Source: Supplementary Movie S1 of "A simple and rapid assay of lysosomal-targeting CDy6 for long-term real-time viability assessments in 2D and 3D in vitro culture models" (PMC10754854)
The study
The authors test whether CDy6, a fluorescent BODIPY-derived dye that labels lysosomal vesicles, can be used to follow the state of living human cells in 2D and 3D culture, by imaging and by reading the dye in DMSO extracts.

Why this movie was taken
It is the shorter of two time-lapse recordings. The supplement says it shows CDy6-labelled lysosomal vesicles ("CLVs") in U2OS cells, a human osteosarcoma line, over 24 h in real time; it is linked to a figure that itself uses HaCaT keratinocytes. No drug treatment is mentioned. There is one panel and one colour: yellow is taken to be CDy6 fluorescence. The paper's usual dye concentration is 100 ng/mL, but the dose and any washing for this movie are not stated. The file has 47 frames; the frame interval is not stated (about 30 min if they evenly span 24 h). No clock or scale bar is visible in the first and last frames.

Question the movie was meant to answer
How do the CDy6 signal and the labelled cells behave during a day of continuous live imaging?

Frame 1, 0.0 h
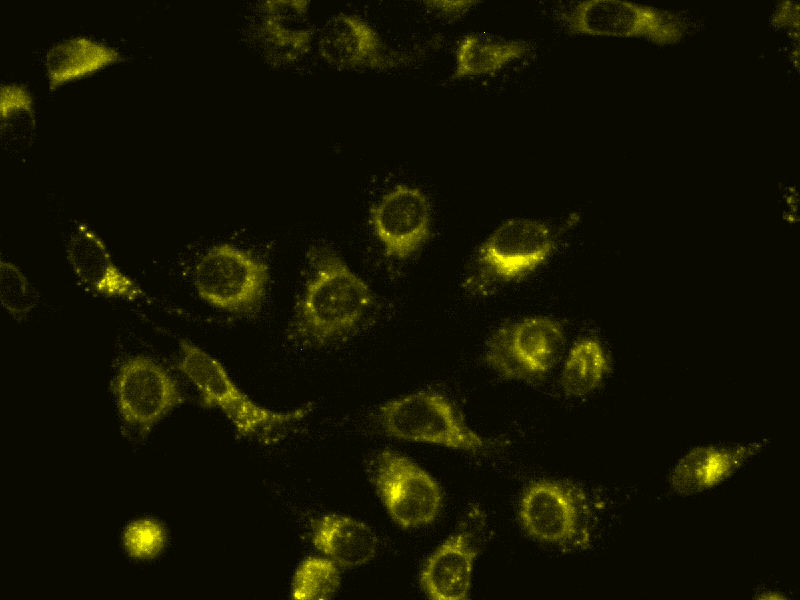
These sparsely plated U2OS cells carry CDy6 in their endomembrane system, and the vesicles it marks are taken to be lysosomes. Lysosomes are acidic organelles that digest material from endocytosis and autophagy. In other cells, dynein carries them along microtubules toward the centrosome and kinesins carry them outward, so their positions vary with nutrition, migration and division. The day-long recording asks whether cells keep the dye, stay healthy, and move or divide while carrying it.

Most cells are now spread, interphase-like and already loaded: nuclei are dim ovals enclosed by labelled cytoplasm. Several cells concentrate CDy6 in a cap on one side of the nucleus, probably where lysosomes gather near the centrosome and Golgi. Others scatter separate puncta toward the periphery or into tapered processes, which suggests polarised, possibly migrating cells. Hazy perinuclear signal accompanies the puncta; it could be dye in other membranes such as ER, or vesicles out of focus in the thickest part of the cell. Brightness differs between neighbours, so uptake or lysosomal content probably varies too.

One compact, round, bright cell lies apart from the others. It could be mitotic, dying or poorly attached, and its rounding alone would concentrate the signal; only its later fate can help decide.

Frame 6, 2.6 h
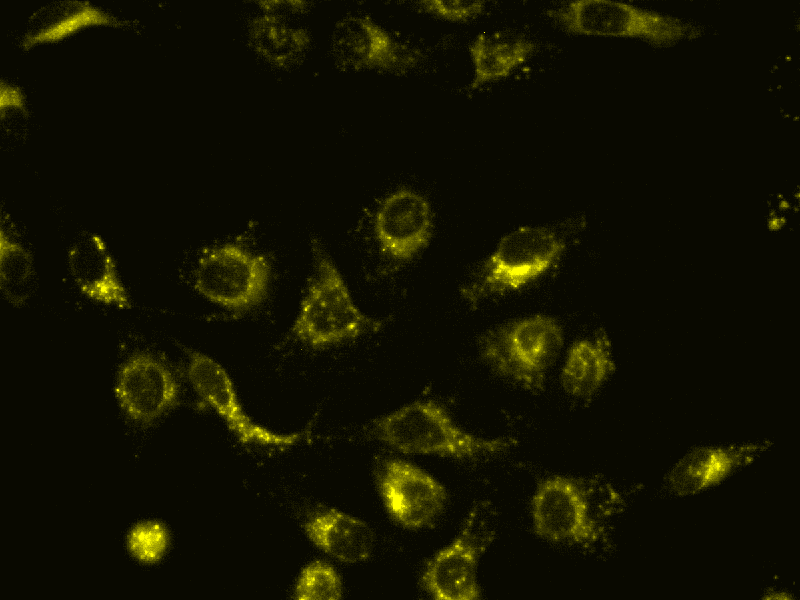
The cells are remodelling their shape slowly while CDy6 signal resolves into more distinct vesicles. In several cells, puncta stand out more clearly against a weaker perinuclear haze by 2.6 h. This would fit dye moving from other membranes into lysosomes, although a small focus shift or bleaching of the diffuse pool could look similar.

The central cell draws into a triangle with a tapered tip, and puncta now lie across its nucleus, probably in cytoplasm above or below it. Nearby, one elongated cell narrows its vesicle-rich process into a thin curved strand, while another gains puncta along a lengthening process, so vesicle distribution follows cell shape, probably along microtubules. Perinuclear caps persist in other cells, suggesting stable lysosome clustering even though individual vesicles cannot be tracked at this interval.

The isolated round cell neither divides nor spreads. An unperturbed U2OS mitosis usually takes about an hour, so ordinary division is now less likely; mitotic arrest, poor attachment or death remain possible.

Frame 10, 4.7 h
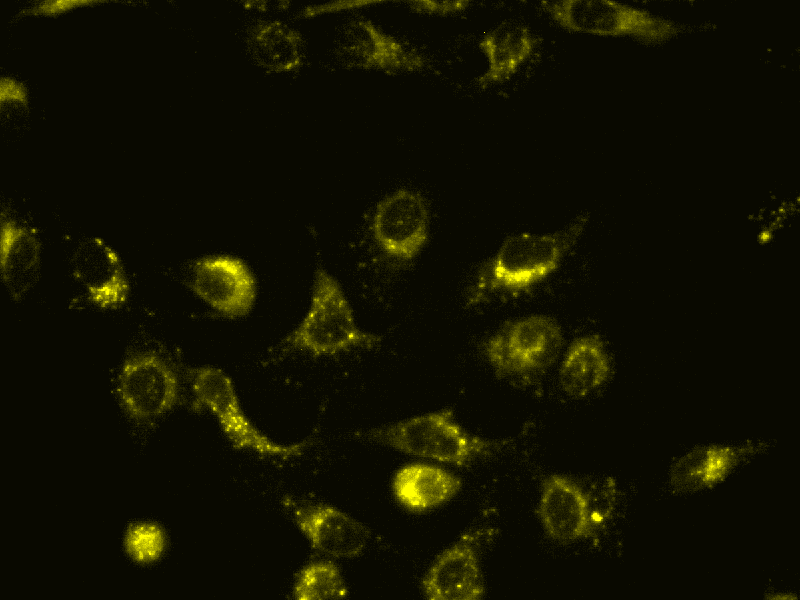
Two spread cells contract and thicken while most neighbours hold their shape. The cell below the elongated central one draws in progressively from about 3.7 h and is a compact, bright oval by 4.7 h. The cell beside the triangular one keeps its scattered puncta until 4.2 h, then within one interval loses most of its peripheral vesicle halo and tapers to one side. Retracting cytoplasm probably carries lysosomes inward and stacks them in a thicker cell, so brightening need not mean new dye uptake. Both still show a dim nuclear area, so neither is clearly in mitosis; early mitotic rounding, migratory retraction and stress all remain possible.

In another cell, one intense body appears at 4.2 h among the vesicles beside the nucleus and brightens by 4.7 h. Lysosomes may be clustering or fusing there, or the cell may have taken up dye-rich debris.

The isolated round cell still neither divides nor spreads, making normal mitosis unlikely.

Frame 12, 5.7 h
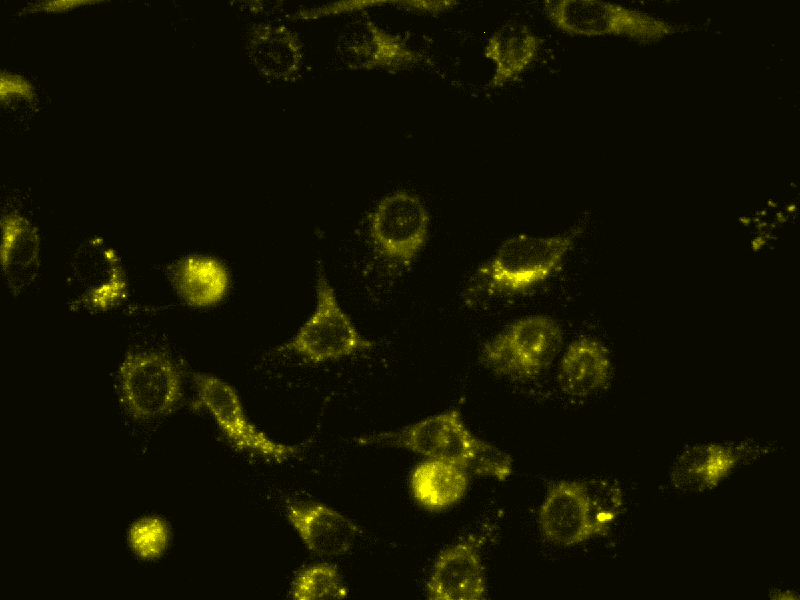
The two contracting cells have now rounded up almost completely, pulling in their cytoplasm and giving up most of their adhesion. The one beside the triangular cell goes from teardrop to near-sphere. A thin, puncta-bearing strand joins it to the next cell, but that strand was already there at 0 h, so it is more likely the neighbour's process or an old contact than a new retraction fibre. The rounding cell's dim nuclear area is less distinct by 5.7 h, which fits either nuclear envelope breakdown or labelled cytoplasm overlying the nucleus. The lower cell keeps a one-sided CDy6 mass and a dimmer region beside it. Neither divides. Smooth outlines fit entry into mitosis, but contraction over more than an hour is slow for mitotic rounding, so stress or detachment is also possible.

Spread cells stay active. The elongated cell pushes out a vesicle-containing process with a broadened tip, while its opposite end thins. The triangular cell's neck narrows and its nucleus shows clearly at the broad base, where puncta are scattered, so the tip is probably a retracting tail.

The intense body beside one nucleus becomes lobed, then elongated, favouring clustered vesicles or an aggregate over one stable organelle. The isolated round cell is unchanged.

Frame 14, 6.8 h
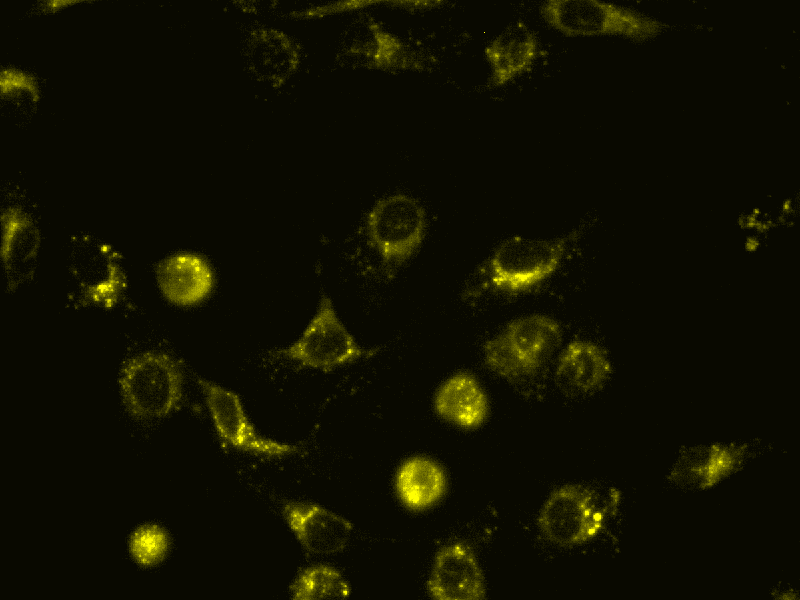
A third cell abruptly gives up its spread shape. The elongated cell, which had extended a process at 5.7 h, pulls in both ends within one interval and becomes a blunt triangle by 6.3 h, then nearly round by 6.8 h. Its lysosomes gather into the thicker body, so the brightening again probably reflects compaction. This speed fits mitotic rounding better than the earlier slow contractions do, but sudden loss of adhesion could look the same.

The two earlier rounded cells stay intact and undivided. The lower one shows a dim centre ringed by signal, which could be a nucleus or a spindle region that excludes membranes. Three roundings in a few hours could be normal cycling in an unsynchronised population, so stress is not required; daughter cells would settle it.

The triangular cell shortens its neck, supporting tail retraction. Beside another nucleus, the intense body resolves into several round bodies, further favouring a cluster of vesicles.

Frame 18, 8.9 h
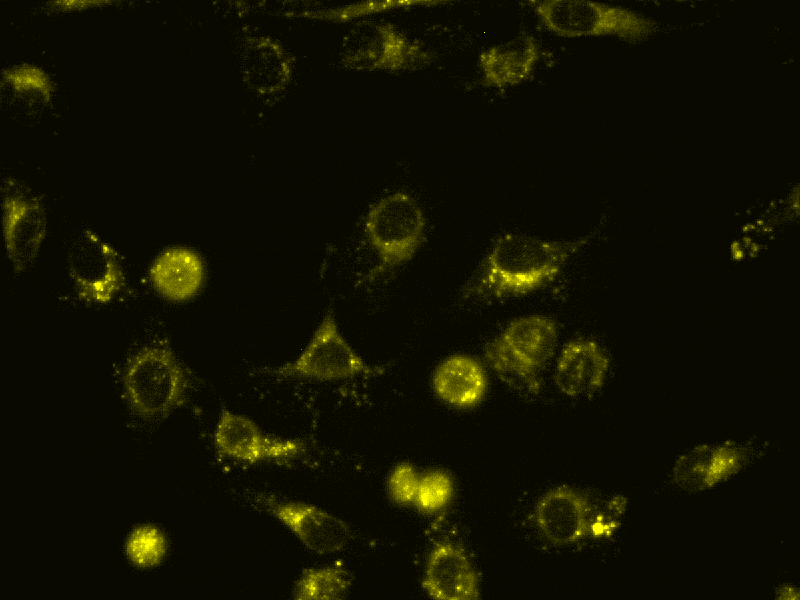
The lower rounded cell divides, which settles its identity as a mitotic cell: still one slightly widened body at 7.8 h, it is two touching lobes by 8.3 h, with a deeper cleft at 8.9 h. In animal cells an actomyosin ring makes this constriction. Both daughters carry bright CDy6, so the labelled vesicles are shared out and dye loading did not block division. They remain round, and final separation cannot be judged. The cell was compact for more than three hours before cleavage but fully spherical for only about two, so part of that time was probably early rounding rather than a long metaphase.

The third rounded cell smooths into a sphere, and it and the one left of the triangular cell remain undivided; mitosis is now more plausible for both, but unproven. The isolated round cell is unchanged.

The triangular cell gains puncta beyond its broad base, probably in a thin lamella opposite its tail. The neighbouring cell shortens its nuclear end toward its vesicle-rich process, consistent with rear retraction.

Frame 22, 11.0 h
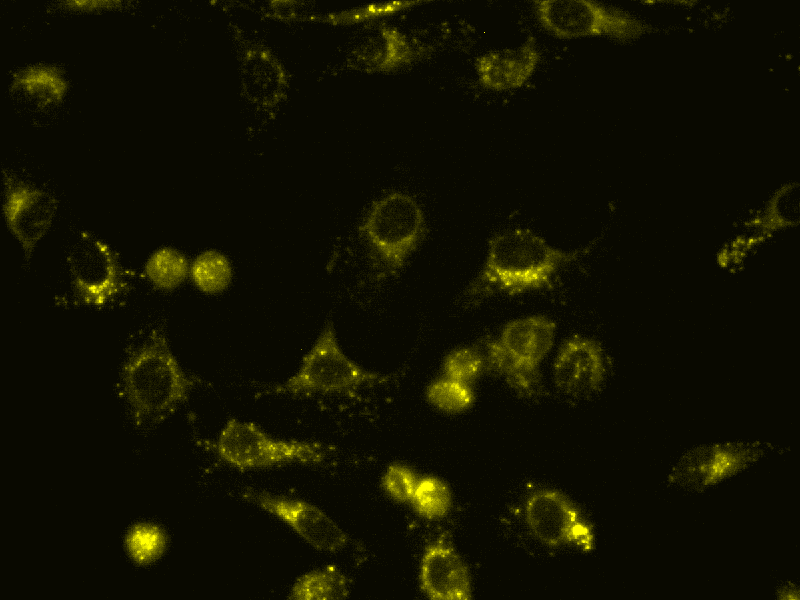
The two remaining rounded cells divide, so all three that rounded up were in mitosis rather than detaching. The cell left of the triangular one is stretched and pinched by 9.4 h and forms two spheres by 9.9 h, which then move slightly apart. The third stays spherical until 9.9 h and is deeply cleft by 10.4 h. Its CDy6 puncta, clustered on one side beforehand, are shared unevenly: one daughter carries about 1.4 times the signal of the other at 11.0 h, although different daughter heights could exaggerate this.

The three cells spent about two to four hours rounded before cleavage. In PC3 cells, example mitoses took 60 min from rounding to cytokinesis in low light and 115 min in high light (PMC8718804), and strong light prolongs mitosis in RPE1 cells (PMC10620154). A delay from light or dye is therefore possible here, unless the assumed frame interval is too long.

In the first daughter pair, signal condenses into bright clusters near the shared boundary, probably lysosomes regrouping after division; neither daughter respreads. Beside another nucleus, the vesicle cluster breaks up and then packs back against the nucleus, supporting mobile vesicles. The isolated round cell stays undivided.

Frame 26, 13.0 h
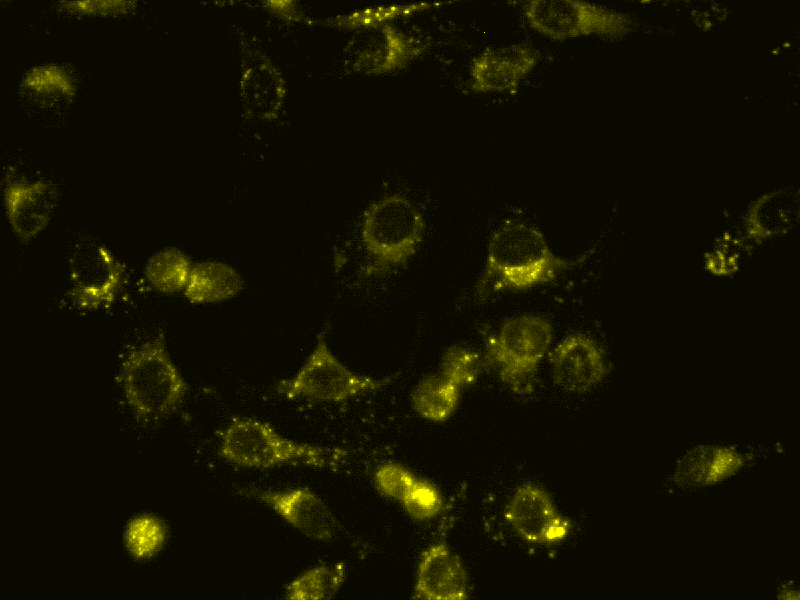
The daughter cells are leaving mitosis but regaining adhesion slowly and unequally. In the pair left of the triangular cell, the right daughter becomes angular by about 11.5 h and an elongated oval by 13.0 h, dimming as it presumably flattens, while its sister stays round and the two come back into contact. The first pair stays compact almost five hours after cleavage: one daughter puts out a few pointed protrusions at 12.0 h, then rounds again. Such slow respreading keeps light or dye stress possible, as does an overestimated frame interval.

In all three pairs, CDy6 gathers on sister-facing sides, most intensely in the first. Lysosomes may be following a centrosome toward the intercellular bridge, but in other cell lines only some dividing cells send a centriole there (PMC2893098), so this is a guess. In the third pair one daughter still carries about 1.4 times its sister's signal, so the uneven sharing persists.

At the far right, a cell moves into view behind its vesicle-filled process: the vesicle tip keeps advancing while the dim nuclear region closes up behind it, which suggests migration with lysosomes ahead of the nucleus. The isolated round cell remains undivided.

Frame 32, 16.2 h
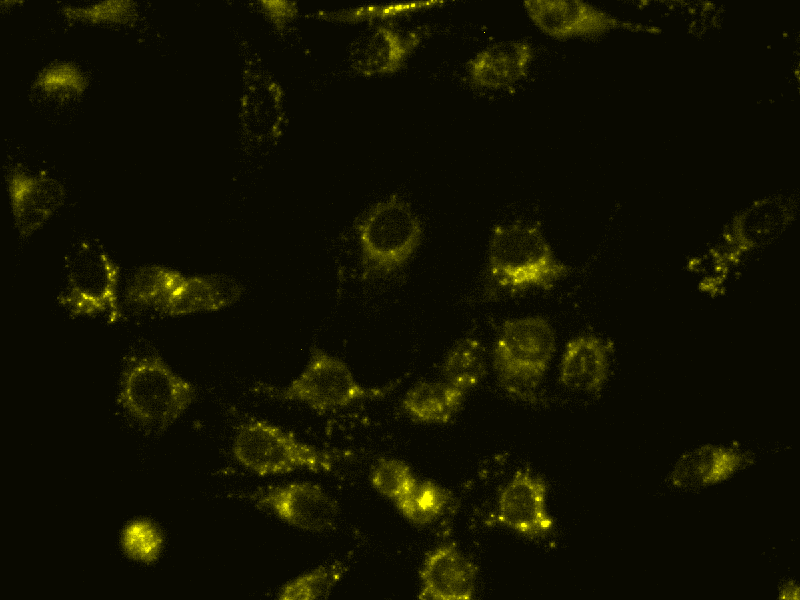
The daughter cells in all three pairs are now re-adhering and flattening, so they are leaving mitosis, though at different paces. The pair left of the triangular cell goes first: the sister that was still round loses its sphere by about 14 h, and by 16.2 h both are low and elongated. CDy6 clusters face each other across their thin dark boundary, supporting lysosome gathering toward the former division site. The third pair dims and shows separate puncta by about 15.7 h, as expected when the cytoplasm thins. The first pair, though earliest to divide, only now loses its smooth outline, and a dim nuclear area appears in one sister. In the other, the intense cluster shifts off the shared boundary toward mid-cell at about 14–15 h, so its lysosomes are not held at the division site. Time since cleavage alone does not set respreading.

Beside another nucleus, the bright cluster disperses into separate bodies as its cell becomes angular, again favouring mobile vesicles. At the far right, the migrating cell keeps advancing, and its leading vesicles fan out into a broader, branched array still joined to the nuclear region. The isolated round cell remains undivided.

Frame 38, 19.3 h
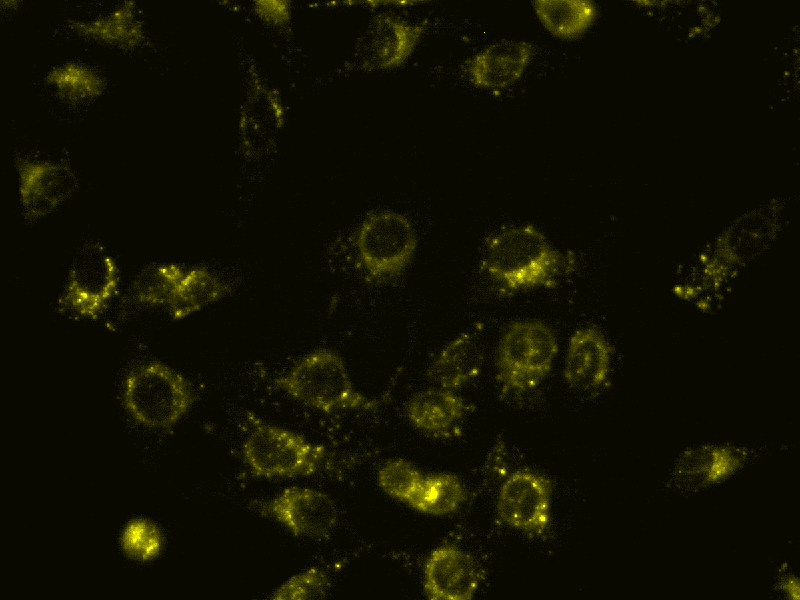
The third daughter pair separates and flattens further, while another cell begins to round up. The third pair's sisters part from about 17.7 h: one stretches into a narrow, dim cell, the other becomes an oval with puncta spread through it. Their lysosomes no longer crowd the shared side, as expected once bridge-directed organisation gives way to interphase positioning. The pair left of the triangular cell also changes, its facing clusters loosening into several bodies.

The first pair lags but is not stalled. Its outline smooths again and one sister keeps an intense cluster, yet the other shows a clear dim nucleus, and by 19.3 h a dim nuclear area also opens beside the cluster. The cytoplasm over both nuclei is therefore probably thinning while adhesion remains poor; stress or a failed final separation could explain the lag.

At the upper edge, a cell loses its long tail between about 17.2 and 18.3 h, then becomes compact and bright. This resembles the earlier pre-division roundings, though retraction alone remains possible. The isolated round cell remains undivided and unspread.

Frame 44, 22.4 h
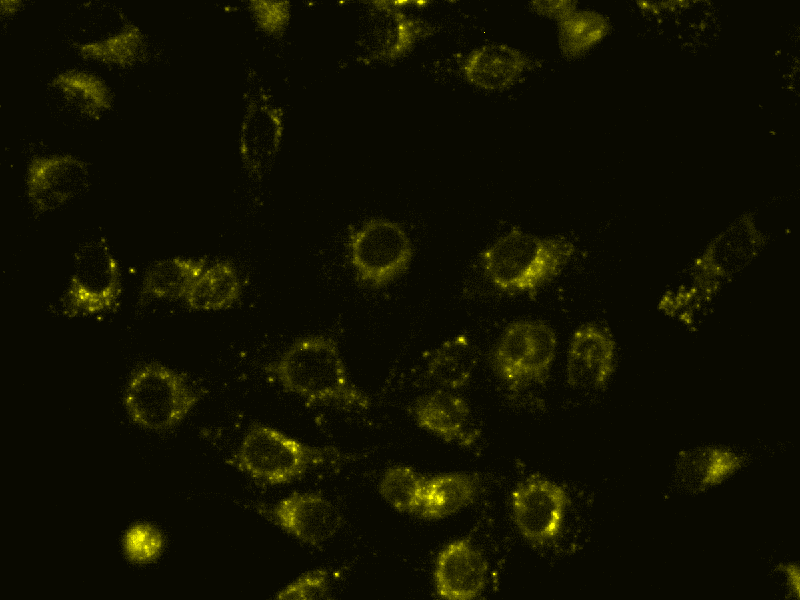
The first daughter pair keeps flattening slowly, now about 14 h after cleavage. The nuclear area beside the right-hand sister's cluster becomes broader and clearer, and by 22.4 h that sister is drawn out with a faint, thin margin. The cluster loosens into separate puncta, suggesting that lysosomes redistribute as the cell flattens. This makes failed recovery less likely, though the sisters still touch and completed separation is unproven.

At the upper edge, the rounded cell very probably divides: a notch indents it at 19.8 h, and by 20.3 h two bodies lie side by side, about two hours after it became compact. This is quicker than some of the earlier divisions, so any delay is not uniform. The body fully in view turns angular and holds two vesicle clusters by 22.4 h. The edge cuts off the other, so the whole cleavage cannot be followed.

The cell that earlier carried the bright vesicle cluster pulls in a vesicle-containing process. By 22.4 h its brightest vesicles form a crescent against the nucleus, and scattered puncta appear on the side opposite the lost process, consistent with repolarisation. The isolated cell stays round and undivided, favouring arrest, death or poor attachment over normal cycling.

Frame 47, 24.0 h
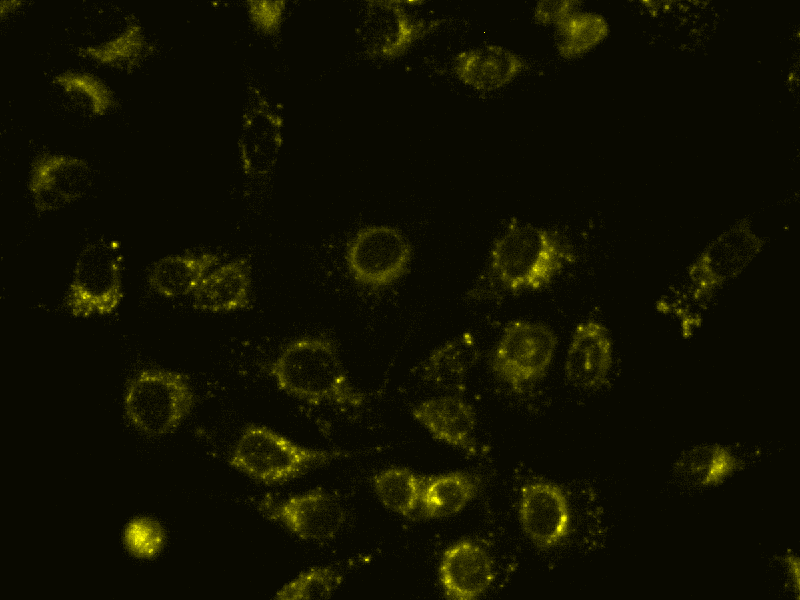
The first daughter pair completes its delayed return to an interphase-like state. Its shared bright mass resolves by 24.0 h into CDy6 around two distinct dim nuclei, with the brightest vesicles in a crescent against the right-hand nucleus. Lysosomes are probably regrouping around each cell's own centrosome as the cytoplasm thins. The sisters still touch, so final separation remains unproven. The pair left of the triangular cell likewise shows two clearer nuclear areas.

Elsewhere lysosomes stay mobile while most cells hold their shape: one cell near the first pair spreads puncta outward but keeps its perinuclear crescent. The two bodies at the upper edge remain in contact, so final separation is unproven there too. The isolated cell never divided or spread. Its displayed signal has fallen by roughly a fifth since the start without a change of shape, so dye loss or bleaching over the day is modest.

Over the day, cells kept visible vesicular CDy6 while moving, dividing and recovering. The dye therefore permits division, but without an unlabelled, unilluminated control the slow mitoses and respreading cannot be attributed to dye or light.

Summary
CDy6 marks vesicles, taken to be lysosomes, whose positions follow cell shape and the division cycle, probably through microtubule transport. Times assume a 24 h recording. At 0 h most U2OS cells are spread, with CDy6 beside the nucleus, in peripheral puncta and in a perinuclear haze. By 2.6 h puncta stand out somewhat more clearly from that haze. Three cells then contract and round between about 3.7 and 6.8 h, brightening mainly because their cytoplasm compacts. All three cleave, the first at about 8.3 h and the others by 9.9–10.4 h, and both daughters in each pair carry labelled vesicles. Two pairs re-adhere by about 16 h; the first to divide lags, showing two dim nuclear areas by 19.3 h and an interphase-like layout only by 24.0 h. Vesicles gather on sister-facing sides, then redistribute as the cells flatten. A fourth, edge-cut cell very probably divides at about 20 h. Other cells remodel or migrate, such as the triangular cell that loses its tail and a cell that moves into view behind its vesicle-filled front. One isolated round cell never spreads or divides.

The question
The movie answers it partly. It shows clearly that labelled cells keep vesicular CDy6 for the whole recording while reshaping, dividing and re-adhering: compare 0 h with 24.0 h, and follow rounding at 5.7 h, daughters at 11.0 h and recovery at 16.2–24.0 h. The displayed signal of cells falls only modestly, by about a fifth, including in the round cell that never changes shape; display scaling is unknown, so this is approximate. Local brightness changes with rounding, flattening and vesicle clustering, so it does not directly report dye amount or lysosome number. The movie cannot show that the dye is harmless, because it has no unlabelled or unilluminated control. Nor does it establish lysosomal identity, or separate dye retention from continued uptake, since washing is not stated. The frame interval is assumed.

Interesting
First, three cells spent about two to four hours rounded before cleaving, the edge cell about two, and one daughter pair took some 14 h or more to flatten. Strong light prolongs mitosis in other cells (PMC10620154), so this could mean a delay from light or dye. The slowness is fairly certain if the interval is right, but its cause is unknown. Vary dye and illumination separately, with chromatin and tubulin markers.

Second, vesicles gathered on sister-facing sides after division, then dispersed, and in one daughter the cluster soon shifted to mid-cell. Centrosomes may move toward the bridge and carry lysosomes with them, although in other lines only some cells send a centriole there (PMC2893098). The clustering is clear; the mechanism is a guess. Image LAMP1, centrosomes and midbodies, and inhibit dynein or depolymerise microtubules after cleavage.

Third, the isolated round cell stayed bright throughout without dividing or spreading. It may be dead, arrested or unattached; if dead, bright CDy6 would not guarantee viability. Its fate is certain within this recording, its state is not. Add a membrane-impermeant death dye, an annexin V probe and a chromatin marker.

